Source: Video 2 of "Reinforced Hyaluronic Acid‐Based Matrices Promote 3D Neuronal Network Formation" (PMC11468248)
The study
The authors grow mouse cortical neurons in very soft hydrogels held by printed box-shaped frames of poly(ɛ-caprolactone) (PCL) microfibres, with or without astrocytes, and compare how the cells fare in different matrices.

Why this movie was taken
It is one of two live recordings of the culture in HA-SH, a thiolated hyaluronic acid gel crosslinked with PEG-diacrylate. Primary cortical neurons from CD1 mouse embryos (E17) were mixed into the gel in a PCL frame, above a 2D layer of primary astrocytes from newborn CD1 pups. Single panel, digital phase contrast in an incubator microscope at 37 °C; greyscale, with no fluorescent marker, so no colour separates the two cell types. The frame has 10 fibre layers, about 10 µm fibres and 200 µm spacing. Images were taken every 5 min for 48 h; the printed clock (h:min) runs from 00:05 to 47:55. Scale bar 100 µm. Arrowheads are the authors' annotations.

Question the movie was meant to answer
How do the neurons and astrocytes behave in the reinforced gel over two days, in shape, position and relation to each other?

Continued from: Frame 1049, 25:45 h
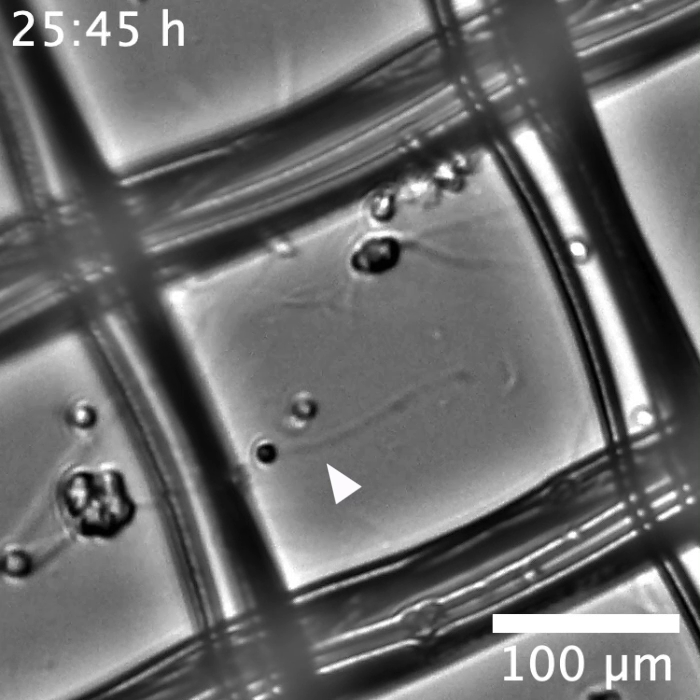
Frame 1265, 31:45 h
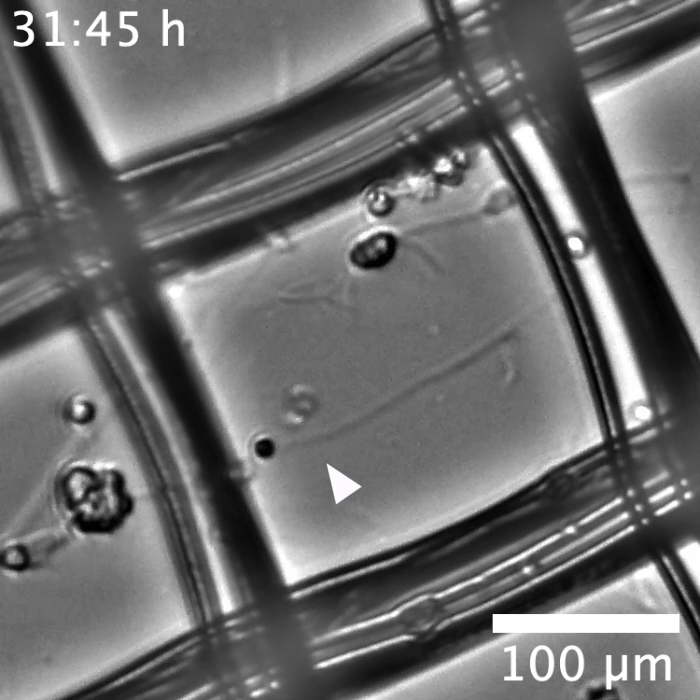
A cell body is now migrating through the gel, so the mesh does not confine every soma as I had inferred. At 26:45 a small soma appears against the two-lobed body, at the base of its upper process, and by 27:05 has separated to about 35 µm from that body's centre. It waits about an hour, then stretches and jumps to nearly 70 µm between 28:00 and 28:25, stopping near the far fibre. A thin process still joins it to the body. Waiting, then a rapid somal jump along an existing process, is the saltatory gait of cortical neurons, in which actomyosin and microtubules pull the nucleus along a leading process (PMC2440755); a small astrocyte is not excluded. The body's dark area falls from about 350 to 300 µm² as the cell appears, so it probably came out of that cluster.

The long neurite pauses for two hours, while its mid-shaft thickening travels outward and merges with the tip by about 27:30. Growth then resumes: the tip gains about 43 µm between 27:45 and 28:25 and nears the fibre by 28:45. Another thickening moves along the shaft at 30:35–31:30. Such travelling swellings fit actin waves.

The two-lobed body's lower process vanishes by 27:45, and a steeper one replaces it by 29:05.

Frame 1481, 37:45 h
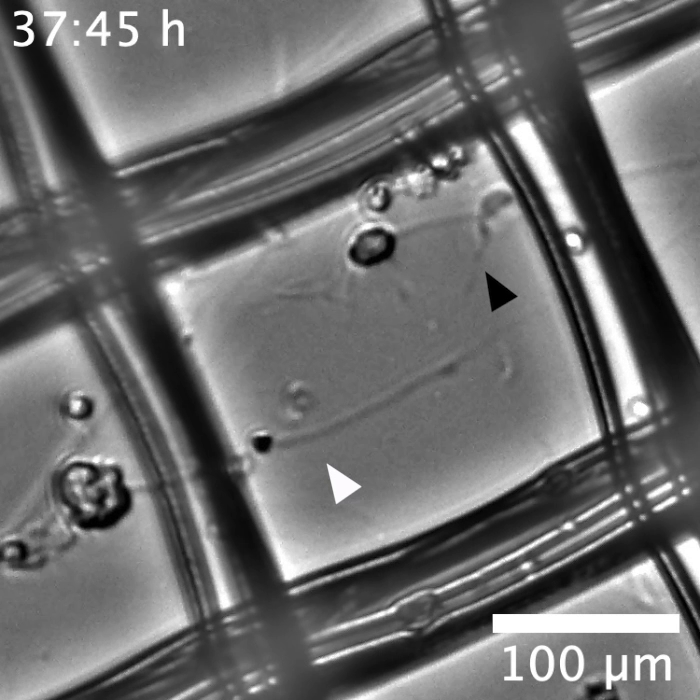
The migrant cell beside the far fibre is now remodelling and probing the gel, so it stopped travelling without becoming inactive. Between 31:45 and 34:45 its rounded body turns angular, then bean-shaped. By 35:05 it sends a straight process of about 47 µm toward the long neurite; at 35:45 its far segment lies close to the shaft, and within about half an hour it is gone. By 37:45 a thicker process of about 25 µm points the same way. Actin-rich tips probing and withdrawing fit this, and contact is not shown. Neuron or small astrocyte remains open.

The long neurite carries another moving swelling: it travels outward from about 50 µm at 36:20 to 108 µm at 37:45, roughly 40 µm per hour. Anterograde actin waves, which briefly widen the shaft as microtubules polymerise, look like this in hippocampal neurons but move faster, 2–3 µm per minute (PMC4805541), so the identification is a guess. The dark round cell becomes wedge-shaped as the shaft joins it more clearly, but a clearer line from the aggregate's side still favours the aggregate as source.

Beside the aggregate, the neuron linked to it loses its round shape from about 36:10, with looped outlines filling the gap. The two-lobed body's lower process extends, disappears and returns short, while its upper process stays.

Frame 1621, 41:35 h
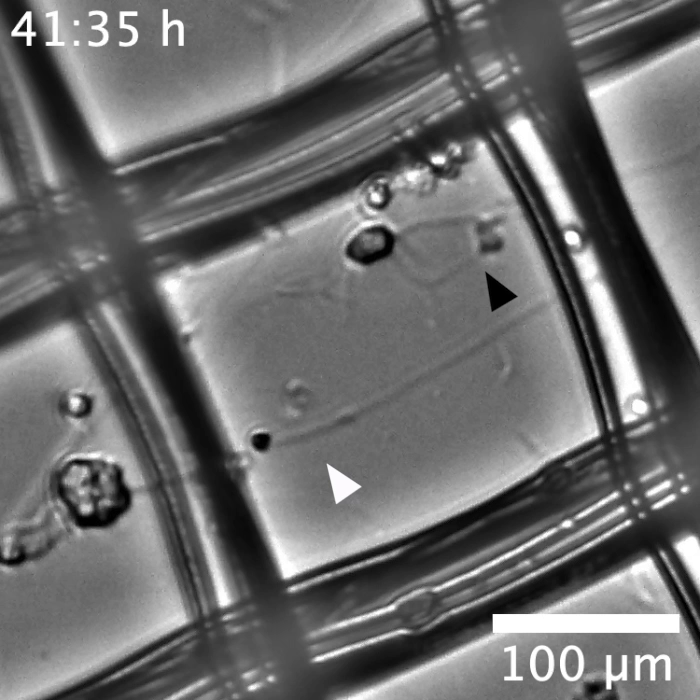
The migrant cell is moving again, in one step rather than a steady glide, and its leading process meets a process from the two-lobed body. By 39:05 the migrant extends about 45 µm toward that body's lower process, which has grown to about 60 µm and ends near the long neurite. The two tips meet or cross around 39:20–39:35 and by 40:00 form one curved line between the cells, which fades in places and is clear again at 41:35. Meanwhile the migrant's soma elongates and by 39:45 has travelled about 20 µm behind its leading process, then rounds into a lobed shape. Leading-process growth followed by soma advance resembles neuronal saltatory migration, with actomyosin pulling the nucleus; a small astrocyte is not excluded. The lasting curve favours real contact, perhaps under tension, though one focal plane cannot prove it. The upper process also reaches the migrant.

The long neurite's swelling arrives near its far end by 38:10, pauses about 145 µm out, creeps about 13 µm and reaches the fibre by 41:15. The shaft had already reached the fibre hours before, so this is a wave or cargo moving along it, with the part beyond perhaps drawn back, rather than first growth. A new swelling forms nearer the base by 41:30.

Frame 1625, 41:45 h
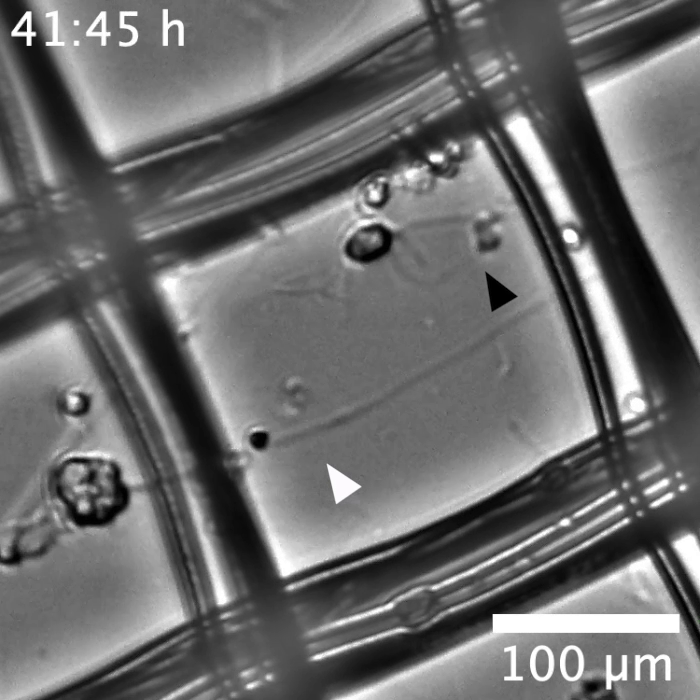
The link between the two cells persists while fine processes reshape beside it. The curved line from the two-lobed body to the migrant becomes fainter in these ten minutes but can still be traced, so the contact suggested earlier is not lost. Inside the curve, a second short branch grows clearer beside the body, probably a new actin-led protrusion. The upper process still reaches the migrant, whose lobed soma becomes more C-shaped without travelling, probably through cortical actomyosin remodelling after its step.

By the lower fibre, a short process seems to gain about 7 µm at its free end, which looks broader, like a growth cone probing the gel, though a focus change is possible. The long neurite persists, and the swelling near its base softens within ten minutes, again favouring an actin wave or moving cargo over a fixed varicosity. The aggregate regroups its inner lobes at a similar width.

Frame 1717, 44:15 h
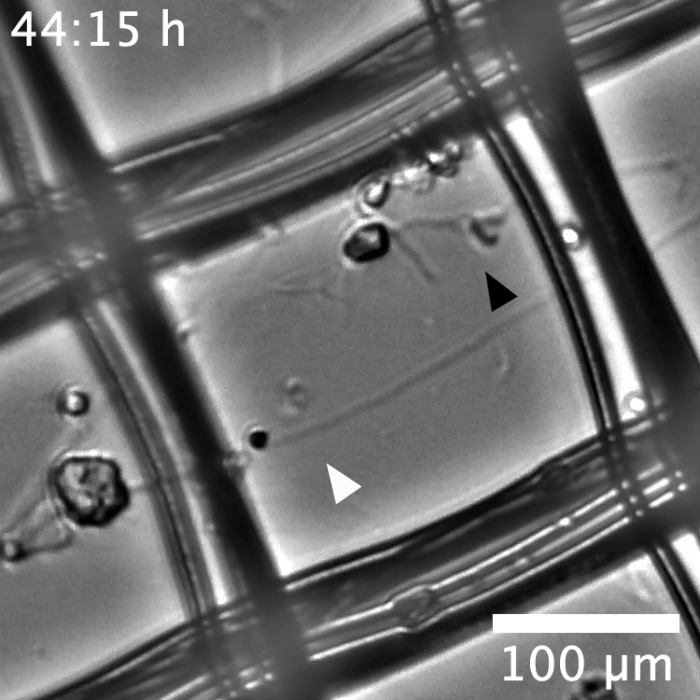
The long neurite may have crossed the PCL fibre. From about 42:40 a line not seen at 41:45 lies in the next compartment, in line with the neurite, its visible part extending about 90 µm beyond the neurite's last visible point. The swelling on the shaft moves outward meanwhile, from about 55 µm at 41:50 to the fibre by 43:05, roughly 70 µm per hour, so material is flowing toward the far end. The fibre hides the join, however, and another cell's process remains possible.

The curve joining the two-lobed body to the migrant disappears by 42:15, and the body's lower branch regrows as a straight, dark-tipped process of about 30 µm, consistent with microtubule invasion behind an actin-rich tip. The migrant stays in place but compacts into a crescent, with the upper process still reaching it.

Beside the aggregate, looped outlines reorganise into a thin, fan-like veil joining it to a small round body. This suggests a lamella, possibly astrocytic, although a large bleb could look similar. The aggregate's many lobes merge into smoother folds at about 38 µm width.

The short process by the lower fibre fades from view, so its earlier gain was not lasting growth, or it has left focus.

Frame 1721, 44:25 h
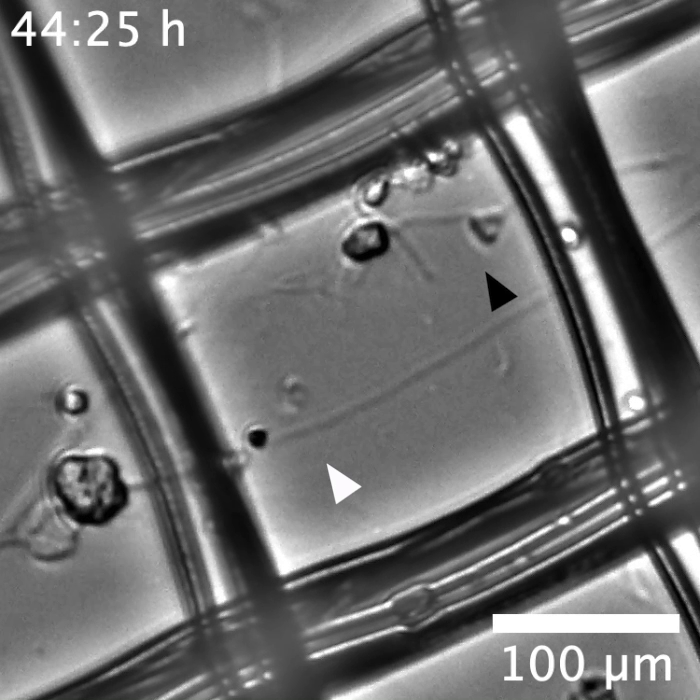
The veil beside the aggregate is collapsing within minutes, while the longer processes hold. At 44:15 it stretched as a thin fan to a small round body. Ten minutes later its outline has drawn in to a rounded, folded lobe about 25 µm across against the aggregate, and the round body is no longer distinct at its far end. A lamella losing its grip and recoiling under actomyosin tension would do this, but a large bleb changing shape fits as well, so my astrocyte suggestion gains no support. The aggregate's smooth folds break up again into small lobes at about 38 µm width, so that merger was temporary too.

The migrant stays in place as its crescent closes into a cup with a pale centre, probably through cortical remodelling, and the upper process still reaches it. The two-lobed body's lower branch keeps its length, though its tip looks thinner. The long neurite and the line beyond the fibre persist without measurable advance, which makes brief flicker less likely for that line but does not show they are joined.

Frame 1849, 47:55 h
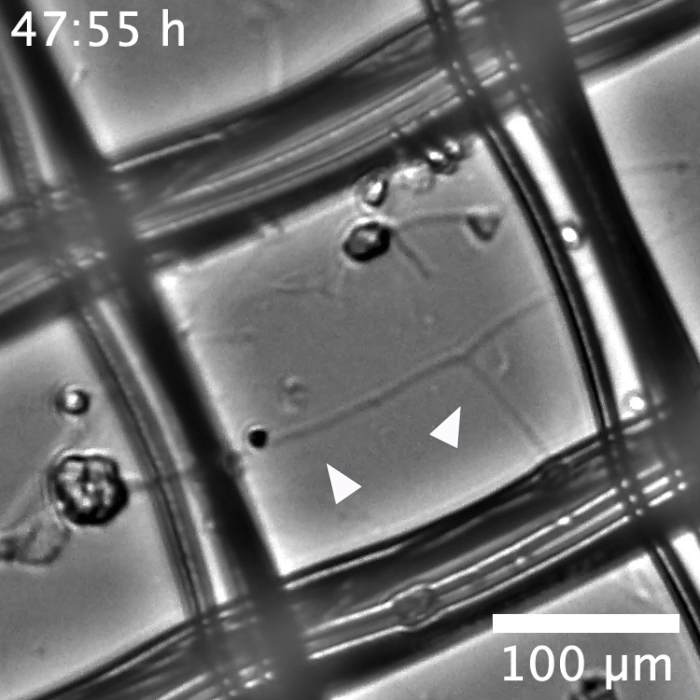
A second process has grown across the gel and met the long neurite, and the two now pull on each other. It comes from the lower fibre near the far corner: a short segment at 45:50 lengthens, and its free tip gains about 30 µm by 47:05. At 47:10 the neurite is still straight; at 47:15 the newcomer has reached it and the shaft is kinked about 6 µm toward it, a bend kept to 47:55. The order argues against a branch sprouting from the shaft. A kink within five minutes suggests adhesion plus tension drawing in a compliant neurite; in olfactory axons, the balance of adhesion and tension governs zippering (PMC5478281). Cadherins could hold the two, but no molecule is reported here. A synapse is not shown, and the source cell is hidden.

The migrant sends a short process that meets the two-lobed body's lower branch by about 45:55–46:10, then withdraws, while their upper process thickens and bows. The migrant becomes triangular without travelling. The aggregate keeps regrouping its lobes. The line beyond the fibre turns faint after about 46:35, so whether the neurite crossed stays open.

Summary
Dissociated embryonic neurons in this soft, weakly adhesive gel must rebuild processes with actin-rich growth cones and microtubules, while the PCL fibres bear the load. The first clear growth is at 7–8 h, when a dark-tipped process leaves the dark body near the upper fibre at about 35 µm per hour and persists. A round neuron beside the aggregate becomes pointed from about 11 h and bears a line of about 36 µm by 19:15. Between 22:45 and 25:45 a long neurite crosses about 115 µm of gel, pauses, then reaches the far fibre by 28:45; swellings travel outward along it at about 40–70 µm per hour. From 26:45 a small cell separates from the dark body, jumps along its process at 28:00–28:25, and steps again by 39:45 behind its own leading process. Processes of the two cells join from about 39:30 to 41:50. At 47:15 a second process meets the long neurite, which kinks toward it. Other branches come and go, and several single cells stay round.

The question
The movie answers this partly. It clearly shows persistent outgrowth, turnover of short branches, soma movement and processes meeting. Most single round cells neither polarise nor leave their places, and abrupt shifts around 19:25–19:30 move the whole construct, not cells within it. The relation between neurons and astrocytes is not settled by the images: the authors' caption says black arrowheads mark neuron–astrocyte interaction, and theirs lies beside the migrant, but no marker separates the types and no cell is seen rising from the astrocyte layer. The migrant's gait looks neuronal. Contact in depth, synapses and viability are not shown, and without another matrix here, no behaviour can be credited to reinforcement.

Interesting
The long neurite's swellings move from base to tip, and growth resumes after one merges with the tip (about 27:30). They resemble actin waves, which travel at 2–3 µm per minute in hippocampal neurons (PMC4805541) and are disputed as drivers of growth (PMC5741660); these are slower. I am confident of the movement, less of its cause. LifeAct and EB1 imaging in the gel would test it.

The aggregate, not the dark round cell, is probably the neurite's source. A line from the aggregate reaches the intervening fibre by 19:50, three hours before the neurite emerges beyond it. In the authors' companion Video 1, several neurites also leave an aggregate while nearby single cells stay round. Clustering might favour survival and growth. Confidence is moderate; sparse GFP labelling, viability dyes and single-cell versus aggregate cultures would help.

The neurite kinks within five minutes of being met (47:10–47:15), as adhesion plus tension would do and as in axon zippering (PMC5478281). The bend is clear, its cause is not. N-cadherin blocking or laser cutting with recoil would test it.

